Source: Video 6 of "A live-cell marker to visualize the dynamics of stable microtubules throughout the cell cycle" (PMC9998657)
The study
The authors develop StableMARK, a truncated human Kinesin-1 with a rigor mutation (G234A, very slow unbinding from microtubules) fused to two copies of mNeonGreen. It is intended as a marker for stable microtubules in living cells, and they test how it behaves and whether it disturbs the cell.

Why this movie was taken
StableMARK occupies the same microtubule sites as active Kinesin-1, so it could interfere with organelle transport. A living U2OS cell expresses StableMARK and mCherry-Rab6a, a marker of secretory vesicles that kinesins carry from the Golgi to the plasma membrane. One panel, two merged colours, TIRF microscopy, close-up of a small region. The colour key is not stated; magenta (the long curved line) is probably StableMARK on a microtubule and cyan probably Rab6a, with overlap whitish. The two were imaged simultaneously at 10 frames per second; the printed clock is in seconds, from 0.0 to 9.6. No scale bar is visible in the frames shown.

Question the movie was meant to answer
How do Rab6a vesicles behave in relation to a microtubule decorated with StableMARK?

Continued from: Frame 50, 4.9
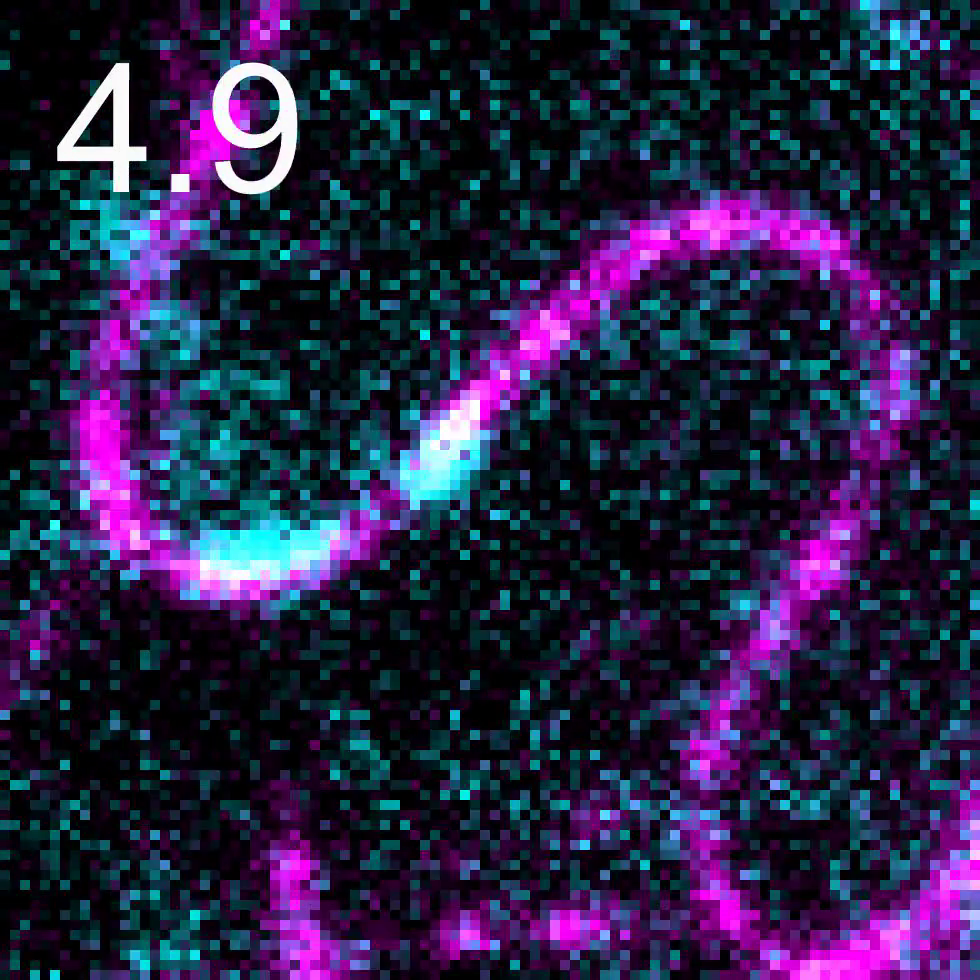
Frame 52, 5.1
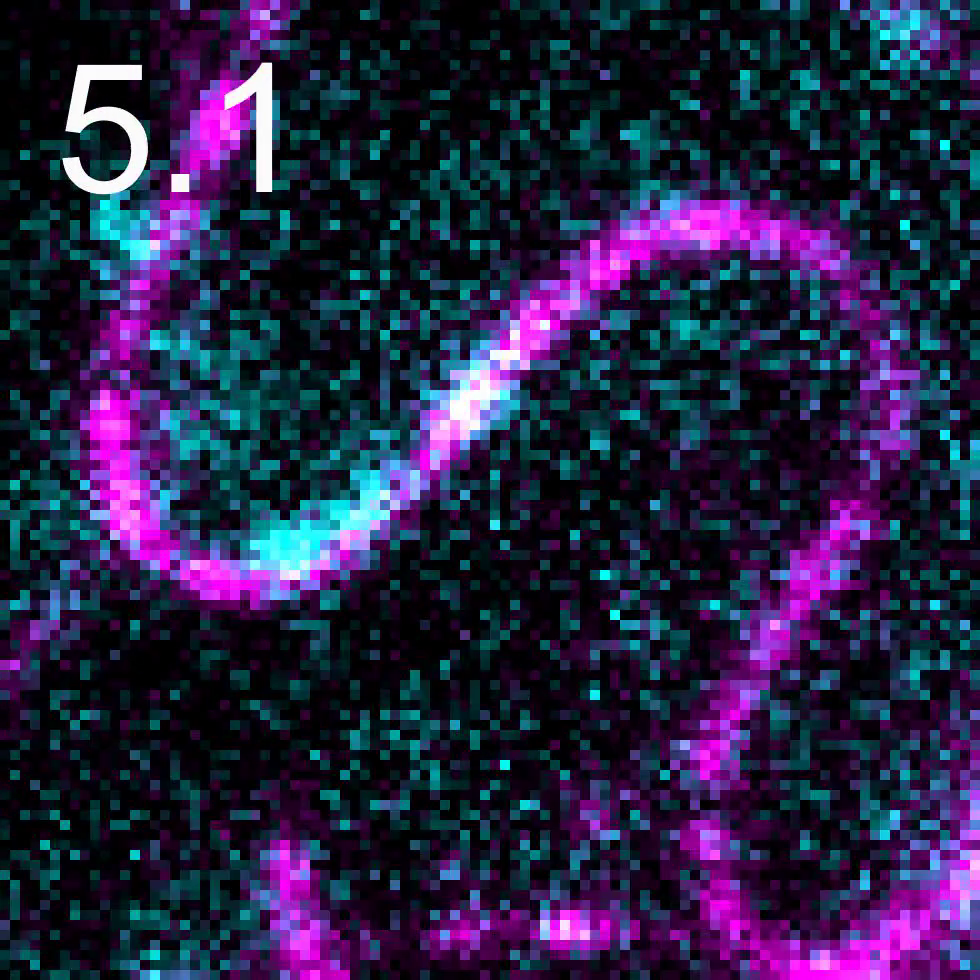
Both Rab6a carriers keep moving in the same direction along the StableMARK-decorated filament, one behind the other. The front carrier advances up the straight stretch about as fast as the rear one, so the slower pace noted at 4.9 s was temporary, as a brief encounter with drag or a rigor motor could produce. It now overlaps the filament more closely, partly because the filament itself is moving: the straight stretch and the side of the bend nearest the crossing both shift toward the inside of the bend, which narrows. A microtubule relaxing after the rear carrier's release would give this, though forces elsewhere on the filament could as well.

The rear carrier leaves the base of the bend with both ends advancing, and its front tapers into a narrow tip, still on the inner side of the filament. Faint Rab6a signal spans much of the space between the carriers at 5.0 and 5.1 s. It could be a thin tubule drawn forward or a tether, but it is barely above background noise and does not establish a link. Decoration persists behind both carriers, and the vesicle beside the upper filament stays put.

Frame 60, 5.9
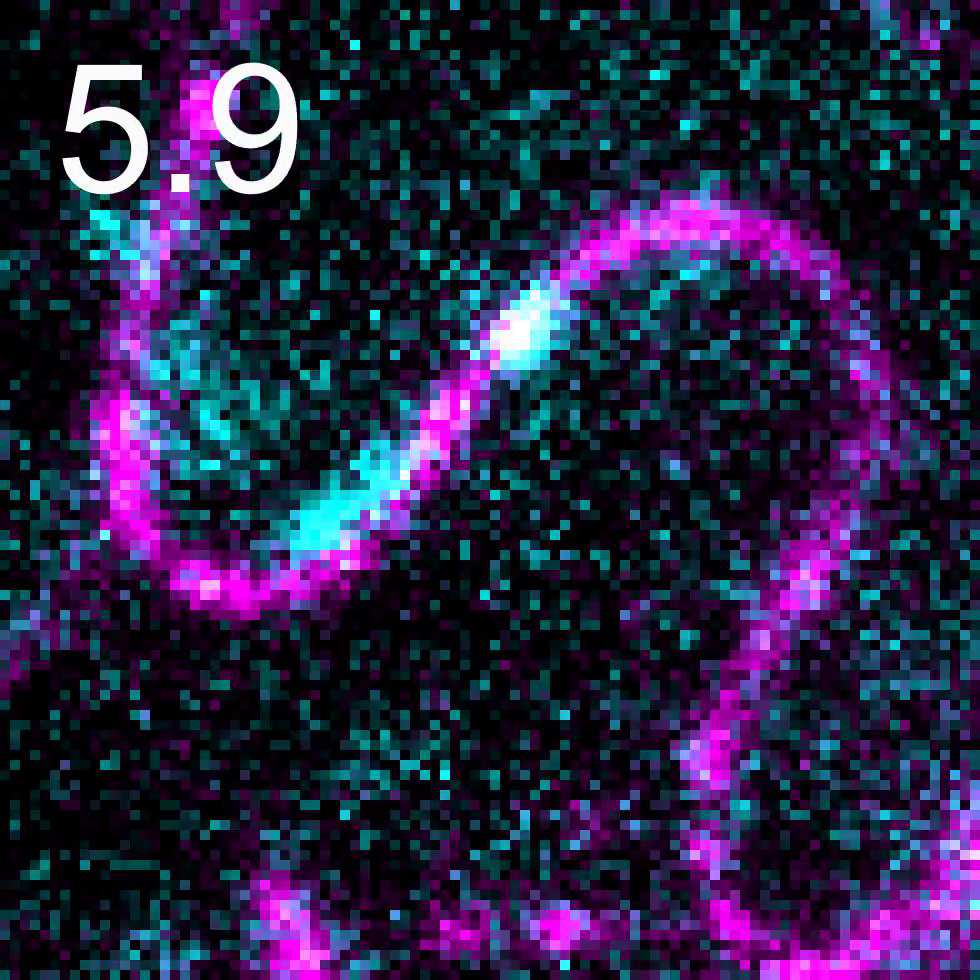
The two Rab6a carriers move at different paces at the same moment, so what slows one does not act on the other. The front carrier barely moves until about 5.3 s, then advances steadily along the StableMARK-decorated filament to 5.9 s. It keeps roughly the same compact length as it goes and stays centred on or very near the filament. Leading and trailing membrane thus move together, as expected for a small carrier pulled by motors that stay engaged.

The rear carrier creeps forward until about 5.4 s, then nearly stops before inching on again by 5.9 s. Most of its body lies on the inner side of the filament, displaced by more than half the filament's apparent width, as if only part of the membrane touches the track or part of it holds another, undecorated microtubule. Either contact could add the drag that slows it; a bound rigor motor or a membrane contact could too.

The decorated gap between the carriers widens again, which weakens the case for a short, taut tether. Neither carrier detaches or clearly reverses, so the slowing does not show a lasting block. The vesicle beside the upper filament stays put.

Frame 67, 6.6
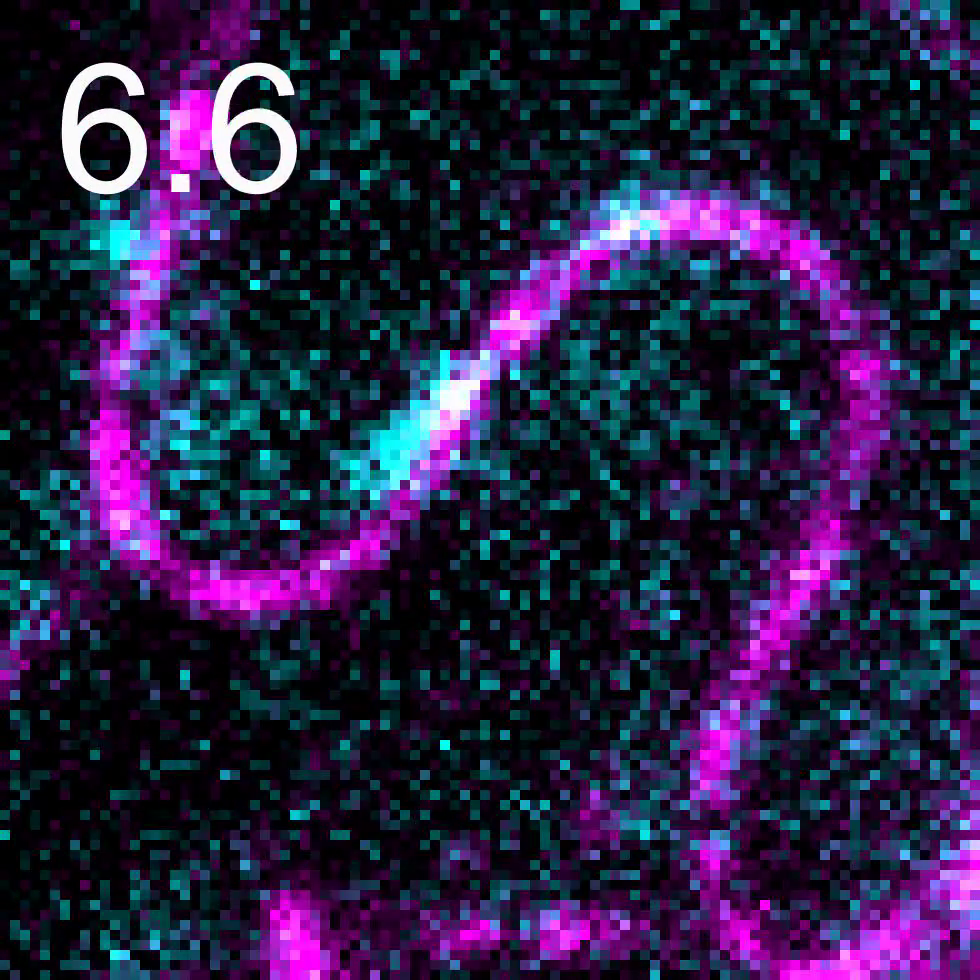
Both Rab6a carriers speed up in the same direction along the StableMARK-decorated filament, the front one first. From about 6.1 s the front carrier moves roughly twice as fast as it did before 5.9 s and reaches the shoulder of the next bend by 6.5 s, with its length little changed. A faster run on the same decorated lattice suggests that its earlier pace was set by passing drag or motor number, not by a fixed limit from the marker. Its weaker signal at 6.6 s could mean that it is spreading out or rising deeper in the TIRF field, but one frame cannot tell.

The rear carrier creeps and pauses until about 6.3 s, then moves as fast as the front one, with its tip and trailing edge both advancing. Its front now overlaps the filament closely while its tail still lies to the inner side, as if motors at the leading end are towing a trailing membrane. Restarting without detaching suggests that the motors, probably several per carrier, stay engaged or rebind quickly among the rigor motors. Decoration persists behind both carriers, and the vesicle beside the upper filament stays put.

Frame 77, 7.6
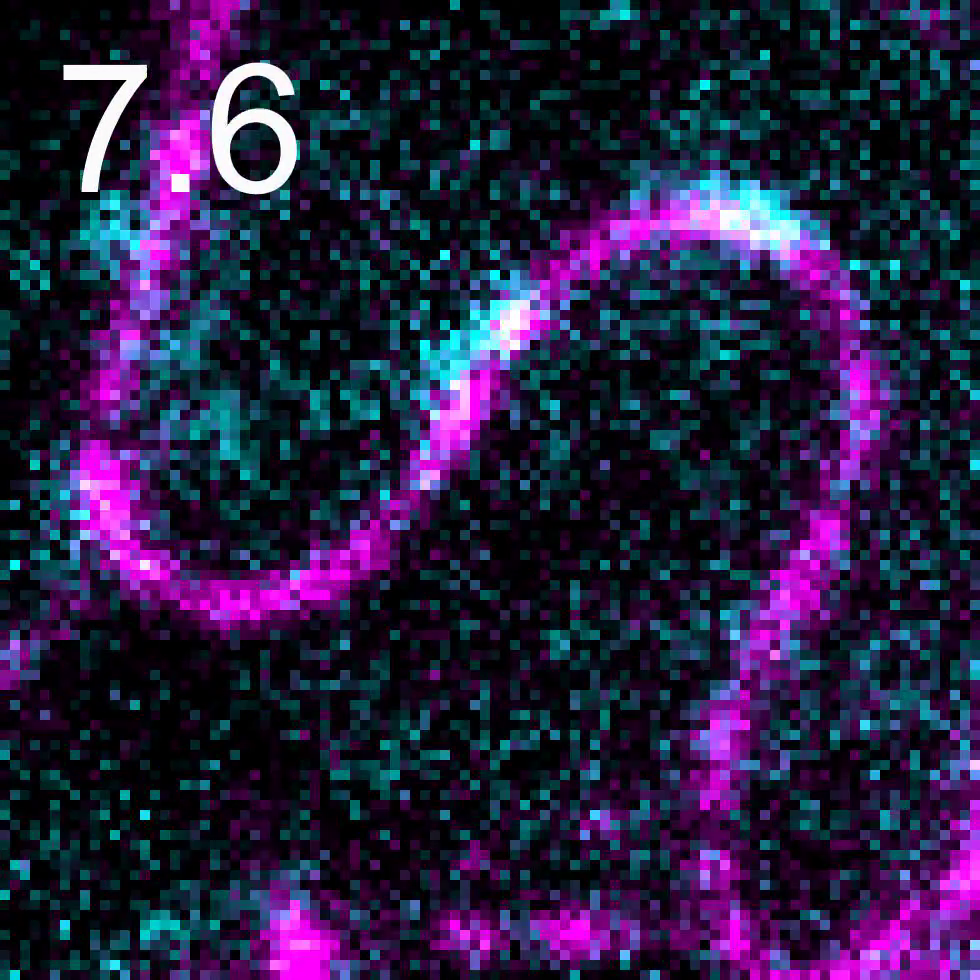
Both Rab6a carriers keep moving the same way along the StableMARK-decorated filament, again at different paces. The front carrier recovers its signal by 6.8 s, so its dimming at 6.6 s was brief and not a loss of cargo. It slows as it climbs and creeps over the crest of the second bend, with its leading edge on the far side by 7.6 s. Curvature alone therefore does not stop it, which fits the earlier hold being local to the crossing, though curvature may contribute to the slower pace.

The rear carrier nearly stalls until about 7.1 s, then advances along the straight stretch. The lattice it leaves is still strongly decorated. Its body still lies to one side of the filament. The front carrier passed along this same stretch centred on or very near the track, so a fixed channel misalignment cannot explain the displacement. The rear carrier probably hangs off the side of its track, trails membrane away from it, or rides partly on an undecorated microtubule alongside; in other cells, endolysosomes also move off-axis around a microtubule near obstacles (PMC5482975). The vesicle beside the upper filament stays put.

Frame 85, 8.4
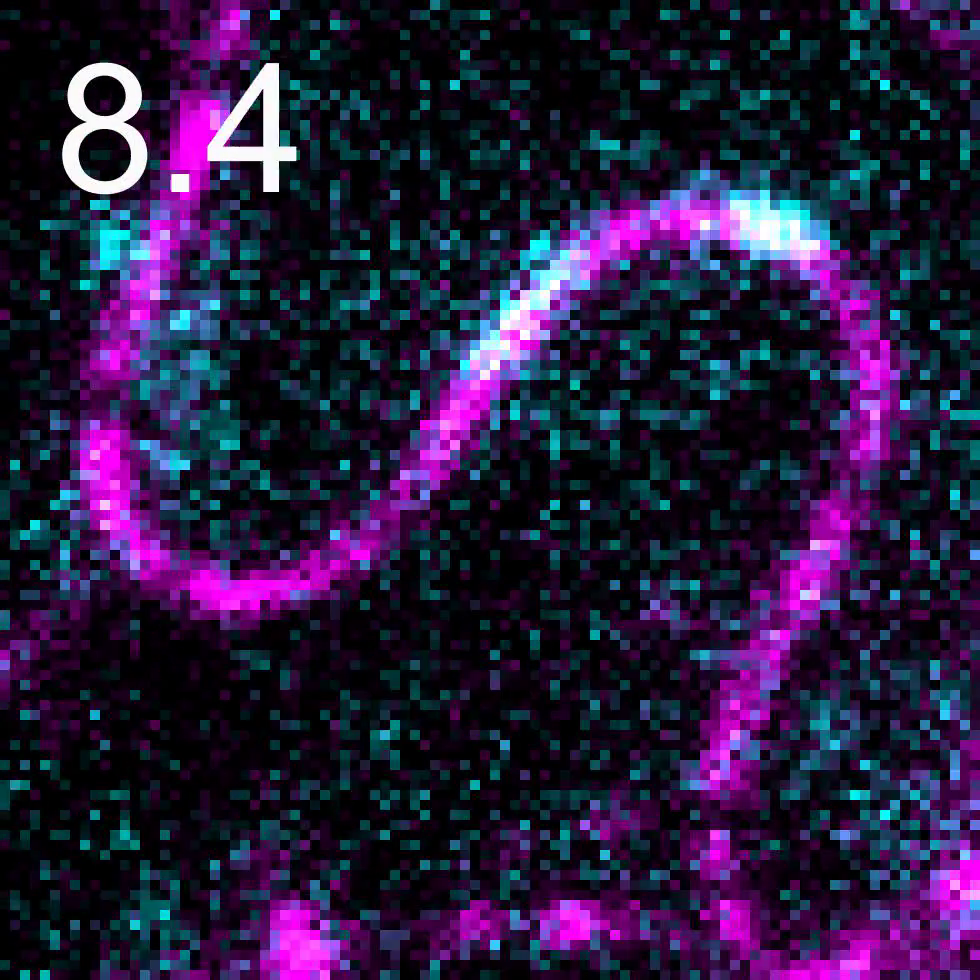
The two Rab6a carriers remain out of step on the StableMARK-decorated filament. The front carrier holds near the crest of the second bend: it gains only a little ground between 7.6 and 8.4 s and stays compact. Drag, a membrane contact or locally dense rigor motors could hold it there, and the movie does not separate these.

The rear carrier makes little headway until about 8.1 s. Then, within about 0.3 s, it moves forward and onto the track: by 8.3 to 8.4 s it lies elongated along the filament with its tip farther toward the bend, and its sideways offset has shrunk to about a third of what it was at 7.9 s. The filament shifts far less than this, so the cargo itself has moved. Trailing membrane may have been pulled in by motors or released from a contact, or the carrier may have let go of a neighbouring, undecorated microtubule. That the restart and the realignment come together suggests that whatever held it to the side was also slowing it.

The lattice behind it stays decorated. The vesicle beside the upper filament stays put, and the haze inside the first bend only flickers.

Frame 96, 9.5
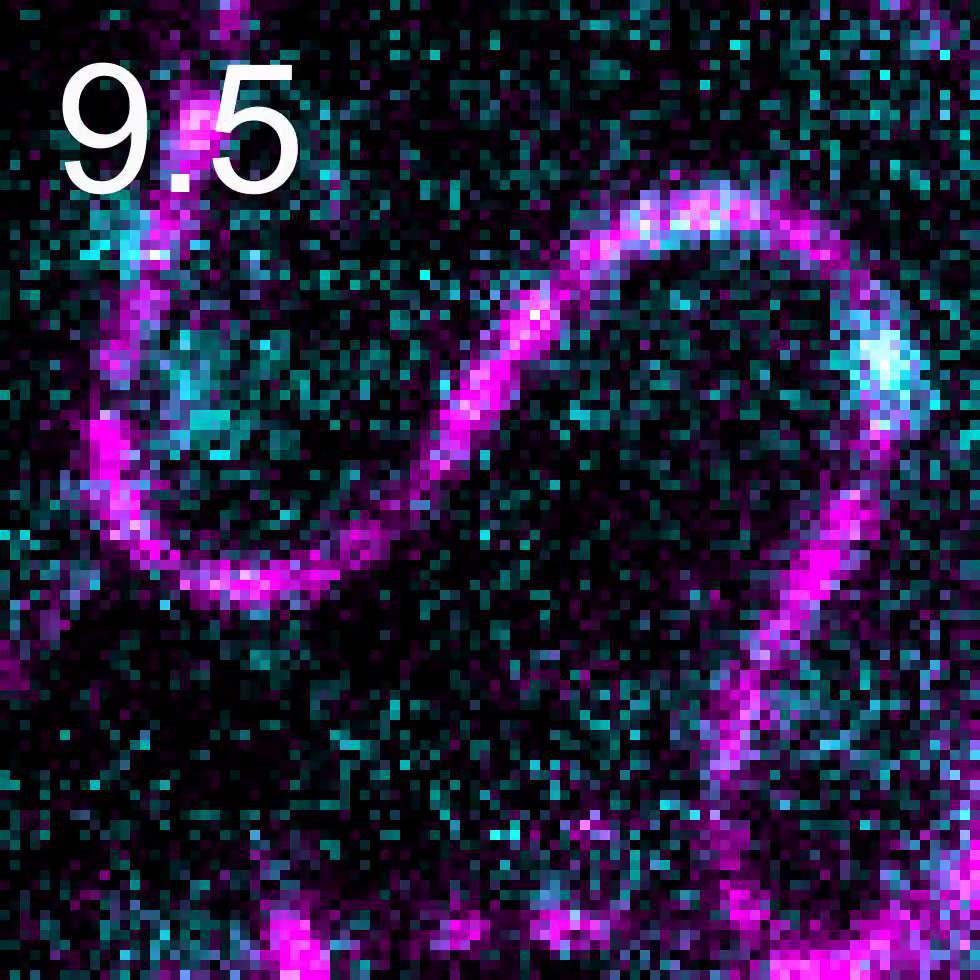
The front Rab6a carrier has overcome its hold near the crest and now runs down the far side of the second bend. It creeps until about 8.8 s, then moves off and keeps going to 9.5 s, several times faster than during the hold, with front and rear advancing together. Its motors probably escaped a local drag or bound rigor motor.

The rear carrier, now centred on or very near the filament, climbs from the straight stretch onto the shoulder by 8.6 s, slows, then reaches the crest by 9.5 s. Its signal weakens from about 9.0 s, perhaps because it spreads along the track or lifts deeper into the TIRF field; fusion would be expected to give a burst and spread, which is not evident.

Both carriers have now passed along much of the same decorated filament, pausing at different places and restarting without clearly reversing. The front one stayed close to the filament throughout, so it gives the firmer evidence against a general StableMARK block; the rear one ran beside the filament until about 8.2 s. Without an undecorated track for comparison, slowing cannot be excluded. The vesicle and haze near the first bend only flicker.

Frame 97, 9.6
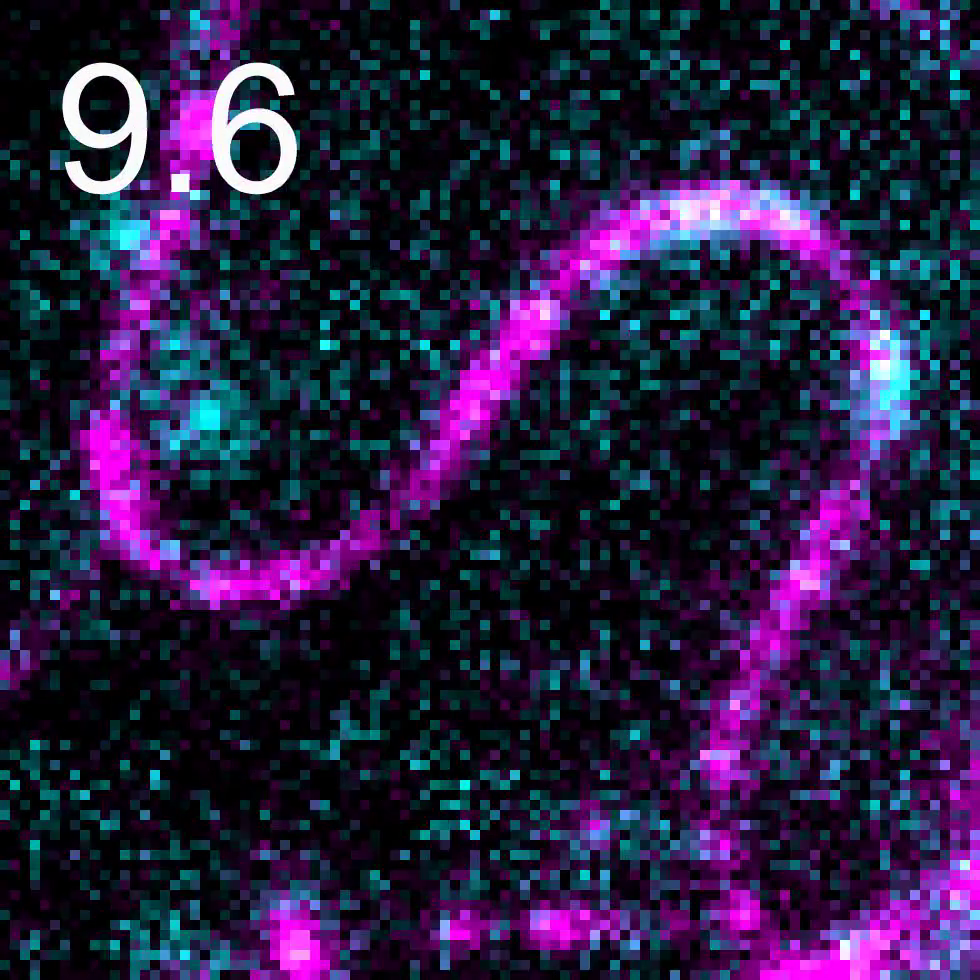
In this last tenth of a second, the two Rab6a carriers stay on the StableMARK-decorated filament, one just past the crest of the second bend and the other partway down its far side. Both signals lie slightly farther along than at 9.5 s, which fits continued travel, but the shift is too close to frame-to-frame flicker to count as a new step. The rear carrier's signal persists over the crest, so its dimming was not loss of the cargo by fusion or detachment. The vesicle beside the upper filament also stays put.

Over the whole movie, then, cargo moves along both filaments, pauses, restarts and turns the bends while the marker stays bound. The front carrier kept close to the decorated filament throughout; the rear one ran off to one side for much of its path, so how fully it used the decorated lattice there is uncertain. Motors probably find enough free tubulin sites between the rigor motors, or work in teams. The pauses may come from crossings, membrane contacts or StableMARK itself; separating these would need undecorated tracks, and motor identity and microtubule polarity remain unknown.

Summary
Rab6a marks Golgi-derived secretory carriers, and motors probably move them along microtubules carrying StableMARK, a Kinesin-1 motor locked in its bound state. At the start, a large carrier sits at a tight bend of the decorated filament, near a crossing with a weakly decorated one. A smaller carrier joins it along the main filament by 0.6 s, and another arrives along the crossing filament by 1.8 s. From about 2.7 s one compact carrier leaves outward, crossing over that filament rather than retracing it. The remaining cargo stretches around the bend and parts by 3.8 s. The front mass moves off, and the rear one clears the crossing by 4.9 s, as the bend swings inward. Both then travel the same way at changing, unmatched speeds until, at 9.6 s, one is on the crest of the second bend and the other partway down its far side. The front carrier stays close to the filament, while the rear one runs to one side of it until about 8.2 s. The filament stays decorated behind them, so their passage does not visibly strip the marker. Enough tubulin sites probably remain free for motors to step, or several motors share the load.

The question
Rab6a carriers move along the StableMARK-decorated microtubule, follow its bends, pause and restart. The movie answers this clearly at the level of behaviour, assuming the likely channel assignment. The sequence 0.0, 2.7, 4.9, 6.6 and 9.6 s shows it best: cargo held at the first bend becomes two carriers that pass along the same decorated track, with no visible detachment or sustained reversal. The front carrier is the firmer case, because the rear one could have used an unseen microtubule alongside for part of its path. StableMARK therefore does not impose a complete block here. Whether it slows transport or lengthens pauses is only partly answered, because no undecorated track is available for comparison, no scale gives speeds and only a few carriers are seen. Motor identity also remains unknown.

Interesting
1. Cargo gathers and parts at the crossing (0.6 to 4.9 s), and the side of the bend bows outward while cargo gathers, then swings inward by most of its apparent width as the rear carrier leaves (4.6 to 5.3 s). The crossing, or a membrane contact there, may hold carriers while motors pull membrane away and load the microtubule. A local hold is moderately likely; the recoil is less certain, since other stretches also wobble without cargo, and true fission is unproven, since clustered vesicles could simply separate. Test with many crossings, a second cargo label and faster super-resolution imaging.

2. One carrier arrives centred on the weakly decorated filament (1.2 to 1.8 s), but another leaves on a line that crosses it (2.7 to 3.2 s). The different paths are fairly clear. An undecorated microtubule would explain the exit, and cargo swinging around the filament is an alternative; two-way traffic on one track is not shown. Test with a total tubulin label, and EB comets for polarity.

3. Two carriers on one track slow at different moments (5.1 to 8.8 s). The front one stays compact and centred; the rear one lies well to one side, then moves onto the filament as it restarts (8.1 to 8.4 s). This points to carrier-specific drag, such as trailing membrane, a membrane contact, a neighbouring microtubule or chance rigor-motor encounters. The offset is not channel misalignment, because the front carrier passed the same places on the track; its cause is open. Test by mapping pauses against StableMARK density, all microtubules and membrane contacts, with a low-expression or non-rigor marker as control.

